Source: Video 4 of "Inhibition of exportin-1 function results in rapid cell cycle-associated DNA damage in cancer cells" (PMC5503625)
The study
The authors treat cultured human cells with selinexor, a small molecule that binds exportin-1 and blocks protein export from the nucleus. They examine DNA double-strand breaks, cell cycle stage and cell fate by fixed-cell staining and by tracking single live cells.

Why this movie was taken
It is an example from the live tracking of HT-1080 human fibrosarcoma cells in 1 µM selinexor. Red is mCherry-BP1-2, a fragment of 53BP1 that gathers into bright foci at sites of double-strand breaks. Green is mAG-hGem(1/110), a FUCCI probe that is present in S/G2-phase and absent in G1-phase. Single panel, red and green overlaid, fluorescence microscopy with a 20X objective. One image every 10 min; the printed clock (h:min) runs from 00:10 to 24:00. No scale bar is visible.

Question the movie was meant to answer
Does this cell form damage foci, at what cell cycle stage, and what is its fate during filming?

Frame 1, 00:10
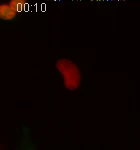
The tracked HT-1080 fibrosarcoma cell starts in G1-phase with no resolvable double-strand-break foci: mCherry-BP1-2 fills its elongated, bent nucleus almost evenly, and mAG-hGem is not detectable there. The nucleus is intact and in interphase, since the probe keeps a sharp nuclear boundary and the chromatin is not visibly condensed or fragmented. Small or faint foci could be missed at this resolution.

The two reporters read separate processes. 53BP1 binds modified nucleosomes around double-strand breaks, so its fragment moves from a diffuse nuclear pool into discrete foci when breaks form, and disperses after repair. The geminin probe is degraded under APC/C-Cdh1 control from late mitosis through G1, then accumulates once that ligase is switched off around S-phase entry.

Exportin-1 normally carries proteins bearing nuclear export signals out to the cytoplasm. Selinexor blocks that route, so cargoes, including tumour suppressors and cell cycle regulators, build up in the nucleus. The movie asks whether this cell then enters S-phase, acquires breaks, divides, arrests or dies.

At the field's edge, a rounded pair of bodies carries both signals, possibly S/G2 or dying cells; a single frame cannot distinguish these.

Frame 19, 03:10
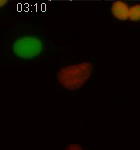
The tracked cell is probably leaving G1 and entering S-phase. mAG-hGem rises slowly and steadily in its nucleus from about 01:30 and is faintly visible over the mCherry-BP1-2 by 02:40 to 03:10, which would mean APC/C-Cdh1 is being switched off and the geminin probe is escaping degradation. The signal is still weak, so this needs confirming by a continued rise. If it holds, 1 µM selinexor has not kept this cell in G1.

The nucleus looks dimmer in mCherry mainly because it spreads: its projected area grows by nearly a fifth while its total mCherry falls by less than a tenth. mCherry-BP1-2 has become mottled, with slightly brighter patches but no discrete, lasting foci, so the frames do not yet show clear double-strand breaks. The nucleus repeatedly bends, rotates and broadens while staying intact. Neighbours shift together around it, suggesting that the view follows a migrating cell whose cytoskeleton deforms its nucleus.

A neighbour with strong mAG-hGem is well into S/G2. The rounded pair stays smooth and carries both signals throughout, which argues against active fragmentation but does not prove viability.

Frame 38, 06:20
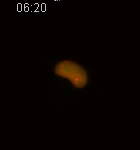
The tracked cell has entered S-phase: mAG-hGem rises steadily through its nucleus, its total signal growing nearly threefold from about 03:40 to 06:20 and reaching roughly half the displayed level of mCherry-BP1-2. This confirms the earlier tentative reading. APC/C-Cdh1 is evidently off, so 1 µM selinexor has not held this cell in G1, although the probe cannot show how fast DNA is replicating.

Total mCherry also starts to climb after about 05:00, so the growing cell is making more of this probe too. As geminin accumulates, mCherry-BP1-2 turns from mottled to finely punctate, and by 06:20 one distinct focus stands out near the indented side of the nucleus. It is probably an early double-strand-break focus, perhaps from a replication fork that stalled and broke, but it must persist to count. The weaker specks change between frames and some may be noise.

The nucleus stays intact and kidney-shaped while it turns, probably bent by the cytoskeleton around the centrosome as the cell migrates. The rounded pair has left view, so its fate stays unknown.

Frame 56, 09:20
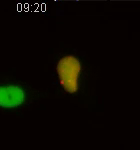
The tracked cell moves further through S-phase while mCherry-BP1-2 gathers into a few lasting foci, so it probably carries double-strand breaks during replication. mAG-hGem keeps rising relative to mCherry, as expected with APC/C-Cdh1 still off. The focus near the indentation at 06:20 seems to persist to about 07:50, joined by several smaller ones around 07:20, though nuclear rotation makes individual foci hard to match. Most then weaken, which could mean repair or movement out of focus.

From about 08:00 a focus sits at the nuclear margin on the convex side, and it brightens until 09:20, when a weaker one lies inside the same lobe. Weak spots on that side around 07:20 may be its start. The marginal focus lies just inside the edge marked by mAG-hGem and only its glow spills past, so damaged chromatin at the periphery is the simplest reading; a small bleb cannot be excluded.

The nucleus still bends and turns without condensing or fragmenting. A passing neighbour has strong mAG-hGem, so is in S/G2, but shows too little mCherry to judge its damage.

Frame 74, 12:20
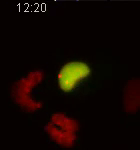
The tracked cell is probably in mid-to-late S-phase or G2 and still carries unrepaired breaks. mAG-hGem rises steadily, overtakes diffuse mCherry-BP1-2 in displayed level at about 10:40 and now outweighs it, but the probe cannot separate S from G2. The marginal focus and at least one inner focus persist to 12:20, turning with the nucleus. Such lasting foci suggest slow or failed repair rather than brief replication stress, and the cell has kept accumulating geminin despite them.

The marginal focus stays on the convex side. The geminin signal there is as strong as elsewhere along the rim, so nothing marks it as a separate compartment. It is therefore probably chromatin at the nuclear periphery, although a small bleb could look the same.

A neighbour crossing view from about 11:10 to 11:50 carries dim mAG-hGem and one focus at its own nuclear margin, so it is probably also in S/G2 with damage. Two other neighbours have lobed, crescent- and ring-shaped nuclei, mCherry and no detectable mAG-hGem, suggesting G1. Such shapes can follow faulty mitosis, but their history was not filmed.

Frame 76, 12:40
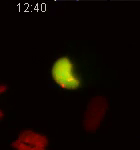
The tracked cell keeps its breaks while its nucleus swings round by about 75 to 90° in 20 minutes. The marginal mCherry-BP1-2 focus stays on the convex side and the main inner focus stays in the same lobe, so both turn with the nucleus, as expected if the probe is bound to chromatin. The marginal focus keeps the same depth at the nuclear rim throughout, which favours peripheral chromatin or an attached bleb over a free micronucleus. The inner focus looks elongated by 12:40, perhaps because two neighbouring foci overlap in this view.

The neighbours shift back together, so the tracked cell has migrated about a nuclear length relative to them. Its indentation comes to face roughly the direction of travel; microtubules around a forward-placed centrosome could turn and indent the nucleus this way, though neither is labelled.

mAG-hGem stays high without chromatin condensation, so the cell remains in S/G2 with no sign of mitosis. Migration evidently continues despite the lasting damage.

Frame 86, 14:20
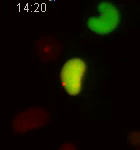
The tracked cell stays in S/G2 with unrepaired breaks, neither dividing nor dying. mAG-hGem remains high about 11 hours after its first faint rise. In many human lines S-phase lasts roughly 8 hours, so this cell may be in late S or G2, but a checkpoint delay cannot yet be claimed.

The marginal mCherry-BP1-2 focus, now about six hours old, keeps its place on the convex side as the nucleus turns and its indentation becomes shallower. That further favours peripheral chromatin or an attached bleb over a free micronucleus. The elongated inner focus resolves into at least two spots by 13:30 to 14:00, supporting the overlap suggested earlier. They blur into a weaker patch by 14:20, perhaps through repair or a shift in focal plane.

A neighbour with a deeply indented nucleus and strong mAG-hGem is in S/G2. A dim round mCherry body with one bright point jumps by a nuclear diameter or more between frames, unlike the attached neighbours, so it is probably a floating or loosely held cell and its point says nothing safe about damage in G1.

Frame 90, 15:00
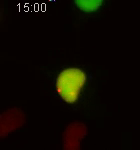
The tracked cell remains in S/G2 with unrepaired breaks while its nucleus is bent and then released. The nucleus folds into a tighter crescent by 14:40, then broadens and its indentation opens by 15:00, probably as cytoskeletal forces shift during migration. It looks brightest when folded and dimmer when spread; both reporters dim together while their totals change by only a few per cent, so a thinner nucleus explains this better than geminin degradation.

The marginal mCherry-BP1-2 focus stays on the convex side through this deformation, supporting attachment to the nucleus. An inner focus is distinct again by 15:00, so its earlier blurring was probably a shift in focal plane or orientation rather than repair. No chromatin condensation suggests mitotic entry.

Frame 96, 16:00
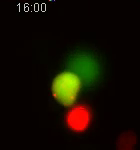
The tracked cell stays in S/G2 with its damage unresolved, while a neighbour is probably entering mitosis. The tracked nucleus becomes rounder and turns back and forth, yet the marginal mCherry-BP1-2 focus, now over seven hours old, and one inner focus persist. mAG-hGem remains high, and some of the extra signal beside the neighbour may be its out-of-focus light. The cell keeps migrating, by roughly one to two nuclear lengths relative to a dim neighbour.

In the approaching neighbour, the compact mAG-hGem signal dims and spreads between 15:00 and 15:30, and a faint thread trails from it at 15:10 to 15:20. Nuclear envelope breakdown would release the probe into the cytoplasm and a thin process, while mitotic rounding would lift the cell out of focus. Dying or detaching cells can look similar, so division must confirm this.

A smooth body with intense mCherry jumps between frames, so it is probably a floating or loosely attached cell, possibly dead.

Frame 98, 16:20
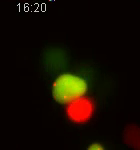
The neighbour suspected of entering mitosis is now probably dividing. Its diffuse mAG-hGem dims by 16:10, and by 16:20 two weaker, unequal bodies lie about a nuclear length apart where there was one, the fainter partly behind the tracked nucleus. Separation together with loss of geminin fits anaphase, when APC/C becomes active and destroys the probe. That strengthens the earlier reading over cell death, though both bodies are out of focus and no chromosomes are visible. Division therefore seems possible in selinexor.

The tracked cell stays in S/G2, with high mAG-hGem and unrepaired breaks. Its nucleus turns by roughly 45-60°, mostly after 16:10, carrying the marginal and inner mCherry-BP1-2 foci with it. A weak second marginal spot probably turns too, which would make it a real focus. The intense mCherry body now abuts this nucleus, so the adjacent mCherry rise is probably stray light rather than new recruitment.

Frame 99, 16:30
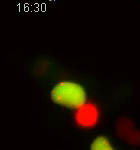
The dividing neighbour is now probably leaving mitosis. Its mAG-hGem has almost vanished within 10 minutes, and a faint mCherry-BP1-2 body appears beside the tracked cell, with a weaker possible second one against the tracked nucleus. Rapid geminin loss fits APC/C-driven destruction, and the mCherry could be probe regathering in re-forming daughter nuclei. This strengthens the case for division in selinexor, although both bodies are too blurred to judge whether the chromosomes separated cleanly.

The tracked cell stays in S/G2 with its damage unrepaired. Its nucleus becomes more oval and turns by roughly another 45°, carrying the two marginal foci and the inner focus through about the same angle. The weaker marginal spot is therefore probably a real focus, so at least three sites persist. The mCherry rise at the nuclear edge follows the point of contact with the intense body, confirming stray light.

Another neighbour entering view carries both probes and small foci, suggesting breaks in S/G2 there too.

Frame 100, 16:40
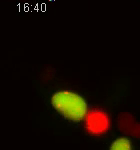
The tracked cell remains in S/G2 with at least two unrepaired break sites. mAG-hGem stays high, and the nucleus is smooth and uncondensed, so mitosis has not begun. The nucleus becomes more elongated and turns by only about 15-20°, carrying the stronger marginal and inner mCherry-BP1-2 foci through similar angles. The weaker marginal spot fades almost into the background mottling, though a faint remnant turns by about the same angle, so the third site is probable rather than certain. As the intense body shifts away, the mCherry rise at the contact edge fades, as expected for stray light.

The neighbour's remaining mAG-hGem falls further while its clearer mCherry body stays visible, only slightly dimmer, and the second is hard to separate from the tracked nucleus's glow. Selective geminin loss with mCherry retained fits APC/C-driven destruction at mitotic exit better than defocus or leakage, which should dim both probes. Division therefore remains the likeliest reading, although the cell is too blurred to show how its chromosomes separated.

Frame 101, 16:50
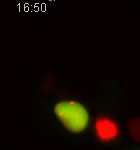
The tracked cell remains in S/G2 with its damage unrepaired, and a gap opens between it and the intense mCherry body. The body shifts together with the dim neighbour beyond it, while the tracked cell keeps its place beside the faint mCherry bodies of the dividing neighbour, so the frames do not show which side moved. With contact lost, the mCherry rise at that nuclear edge is gone, as expected for stray light.

The nucleus turns by about 15° and becomes bean-shaped, flattening along the side near the inner focus, probably under cytoskeletal force. The marginal and inner mCherry-BP1-2 foci keep their places. Fainter spots at the rim and in the opposite, broader lobe turn roughly with the nucleus, but their contrast is close to the background mottling, so a third break site is possible rather than established. mAG-hGem stays high without chromatin condensation.

The neighbour's clearer mCherry body holds its signal with almost no mAG-hGem, as a cell that has left mitosis should, but it is too blurred to judge clean division.

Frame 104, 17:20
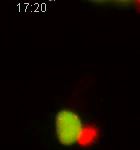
The tracked cell remains in S/G2 with at least two unrepaired break sites. Its nucleus changes from a bean to a smoother oval and turns by roughly 35°, mostly after 17:10, carrying the marginal and inner mCherry-BP1-2 foci with it. The marginal focus fades at 17:00 and is distinct again by 17:10, too fast for likely repair and re-damage, so it probably left focus briefly. The third site is not reliably resolved. mAG-hGem stays high without chromatin condensation, so mitosis has not begun.

The intense mCherry body touches this nucleus again by 17:00. It then looks smaller and more angular, and its total signal falls by more than a quarter by 17:20, so it is probably shrinking or losing probe.

Two faint mCherry bodies beside the tracked cell are now visible, without detectable mAG-hGem. The clearer one can be followed at every time point since 16:30 as it lengthens, so they are probably G1 daughters of the dividing neighbour, which had rounded by about 15:10. Its mitosis would then have taken a little over an hour in selinexor.

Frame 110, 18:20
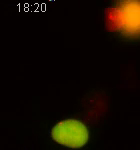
The tracked cell has now held geminin for about 15 hours without entering mitosis, making a delay in S or G2 increasingly plausible. Damage signalling that restrains CDK1 could cause this, but an untreated comparison is needed. The marginal mCherry-BP1-2 focus, about ten hours old, persists as the nucleus swings sharply by 17:40, back by 18:00, then forward again. The inner focus follows the early swings but is unresolved by 18:20, through repair or loss of focus. At 17:30 the intense mCherry body overlaps the nucleus; that glow clears by 17:40, so it was not new recruitment.

The body then spreads and fades gradually into a faint, uneven patch with small specks. It may be a loosely attached cell flattening, but the large loss suggests probe leaking through a failing membrane, or defocus; death is unproven.

A rounded neighbour with strong signal from both reporters enters view beside an mCherry-rich body. It could be mitotic or dying.

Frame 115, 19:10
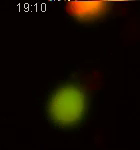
The tracked cell is probably entering mitosis, about 16 hours after geminin first appeared and with damage still marked shortly beforehand. Its nucleus stays sharp until 18:40, folds around a deep notch at 18:50, then within 10 minutes becomes a rounder, dimmer mAG-hGem body with a soft edge. Nuclear envelope breakdown would release the probe into the cytoplasm, while mitotic rounding would lift the cell out of focus. A small mCherry-BP1-2 spot in the faint neighbour stays resolved at 19:00, arguing against field-wide defocus. Geminin's persistence fits a stage before anaphase, but early death or detachment could look similar.

The marginal focus remains faintly visible at 18:50, then is lost. In other cells 53BP1 leaves break sites during mitosis, so its loss need not mean repair. If mitosis is confirmed, any S/G2 delay was not a permanent arrest.

The rounded neighbour keeps both signals without dividing, so prolonged mitosis or death remains possible.

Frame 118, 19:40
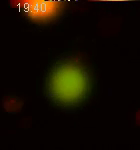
The tracked cell probably remains in mitosis before anaphase, having kept mAG-hGem for about 40 minutes since it rounded near 19:00. Its signal becomes more circular, with a broader soft halo, but neither splits nor fades abruptly. That fits a rounded cell whose released probe fills the cytoplasm while APC/C has not yet begun destroying it, perhaps because the spindle assembly checkpoint is still waiting for chromosomes to attach. Many human cells need roughly 30 to 60 minutes to reach anaphase, so this is not yet a mitotic delay. No chromosomes are labelled, and rounding before death remains possible, though fragmentation is absent.

No mCherry-BP1-2 foci are resolvable, which fits mitotic release or defocus and says nothing about repair. The faint, specked patch left by the fading mCherry body now abuts the rounded cell's margin. A small mCherry body with a sharp point and a trace of mAG-hGem moves by about its own length or more between frames, so it is probably a floating fragment or dying cell rather than a G1 neighbour with damage. The other rounded neighbour still retains both reporters without dividing.

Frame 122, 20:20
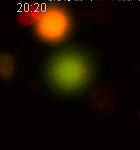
The tracked cell probably remains in mitosis before anaphase, now about 80 minutes after it rounded. That exceeds the 30 to 60 minutes many human cells need and the little over an hour taken by the neighbour that probably divided earlier, so a mitotic delay is becoming plausible. Its mAG-hGem stays strong in a single round body; the halo widens after 19:50 as the centre dims slightly while the total is unchanged, which fits the cell lifting further out of focus better than APC/C destroying the probe. In other cells exportin-1 recruits RanBP2-RanGAP1 to kinetochores and spindles, and an exportin-1 inhibitor disrupts this [PMC12246119], so selinexor might slow chromosome attachment, but unrepaired damage or early death could also explain the hold.

A small, sharp mCherry spot appears over the cell at 20:00 and reaches its margin by 20:20. The specked remnant of the faded mCherry body lay against this cell at 19:20 to 19:40, so the spot is probably a fragment of it clinging to the surface, not new damage here.

The other rounded neighbour draws nearer, still holding both reporters more than two hours after entering view without dividing, so prolonged mitosis or death remains possible.

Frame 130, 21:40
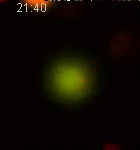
The tracked cell is still rounded, and if it is in mitosis, anaphase is now clearly delayed: about 2 h 40 min have passed since it rounded near 19:00. Its mAG-hGem persists in one round body without splitting or abrupt loss, so APC/C has probably not begun destroying the probe. A spindle checkpoint held on by poorly attached chromosomes would explain this, but a dying or detached cell could also stay round and labelled. The signal is perhaps slightly dimmer relative to mCherry by 21:40, a change of a few per cent that is too small to read as slow geminin degradation.

A sharp mCherry spot alternates between lying over the cell and just beyond the same side, with two spots at 21:40. Spots that stay with one side of the cell, sharp while the cell itself is blurred, fit fragments of the faded mCherry body stuck to its surface better than break foci. New damage remains unproven.

The other rounded neighbour reaches the edge of view, undivided in the frames where it is visible.

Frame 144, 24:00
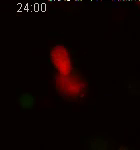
The tracked cell has divided, about 3.5 h after it rounded, and gives two daughters in G1. mAG-hGem falls relative to mCherry from about 22:00, is down by roughly a third at 22:30 while the cell is still single, and by 22:40 two separate lobes lie side by side; by 23:00 geminin is almost gone. That is the destruction expected once the spindle checkpoint releases APC/C and the cell goes through anaphase, so the long rounding was a delayed mitosis, not the death or detachment I had kept open. A checkpoint slow to be satisfied probably caused the delay, but its trigger is unknown.

By 23:00 to 23:10 mCherry is concentrated in both daughters, consistent with import into re-forming nuclei. They then enlarge and flatten, and by 24:00 lie touching or overlapping; a chromatin bridge cannot be excluded.

The sharper daughter is mottled without clear foci, while the other is too blurred to judge. The specks near it were already on the cell before division, so they are not convincing new damage. The cell thus divided after carrying S/G2 foci, but whether those breaks were repaired is unresolved.

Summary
This HT-1080 cell, with exportin-1 inhibited, passed from G1 through S/G2 and divided after carrying damage foci. 53BP1 binds modified nucleosomes beside double-strand breaks, so mCherry-BP1-2 gathers there. APC/C destroys the geminin probe from anaphase through G1, so mAG-hGem reports S/G2 and early mitosis.

At 00:10 the nucleus had diffuse mCherry-BP1-2 and no detectable geminin. Geminin appeared faintly by about 03:10 and rose clearly by 06:20, when the first distinct focus formed. A marginal focus arose around 08:00 and lasted almost eleven hours, with at least one inner focus for much of that time; both turned with the nucleus, as chromatin-bound probe should. Geminin stayed high until mitosis, about 16 hours after it first appeared. Near 19:00 the cell rounded and its foci were lost from view, through mitotic release or defocus. Geminin fell from about 22:00, two lobes were separate at 22:40, and geminin was almost gone by 23:00. At 24:00 two geminin-negative, mCherry-positive daughters lay touching or overlapping.

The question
The movie answers this largely, but not completely. The cell formed few but lasting foci, first seen in geminin-positive S/G2-phase (06:20, then 08:00 to 18:50, faint at the end; clear at 12:40, 16:30 and 18:20), with none resolved in G1 at 00:10. The rise of geminin just beforehand makes S-phase likely for the first focus, but the probe cannot separate S from G2. The fate was division into two G1 daughters after slow mitosis (19:00 to 22:40, then 24:00), without death or permanent arrest while filmed. Repair, clean segregation and the daughters' later fate remain open. One cell without an untreated control cannot show that selinexor caused the damage.

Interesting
The marginal focus stayed on the convex side, at the rim of the nucleus, for almost eleven hours (09:20, 12:40, 18:20). Geminin there was no weaker than elsewhere along the rim, so peripheral chromatin is likelier than a separate micronucleus, though a small attached bleb is possible. I am fairly sure it persisted, but unsure of its structure. Confocal imaging with DNA and lamin labels would test this.

Mitosis probably lasted over three and a half hours, against a little over an hour for a neighbour that probably divided here (15:10 to 16:20). Another selinexor-treated HT-1080 cell filmed in the same study stayed round for about seven hours before dividing, so slow mitosis recurs but is not universal. Poor kinetochore attachment after exportin-1 loss [PMC12246119], under-replicated DNA or phototoxicity could hold the spindle checkpoint. I am fairly confident of the delay, not its cause. In other cells mitotic delay can trigger p53-dependent arrest in the next G1 [PMC11821534], so these daughters might stop there. Histone and kinetochore labels, an MPS1 inhibitor, longer filming and untreated cells would separate these.

Some geminin-negative neighbours had lobed or ring-shaped nuclei, one with a slit-like gap at 12:40. This might reflect faulty mitosis, but their history was not filmed and HT-1080 nuclei may vary anyway, so confidence is low. Tracking through mitosis and comparing nuclear shapes with untreated cells would test it.

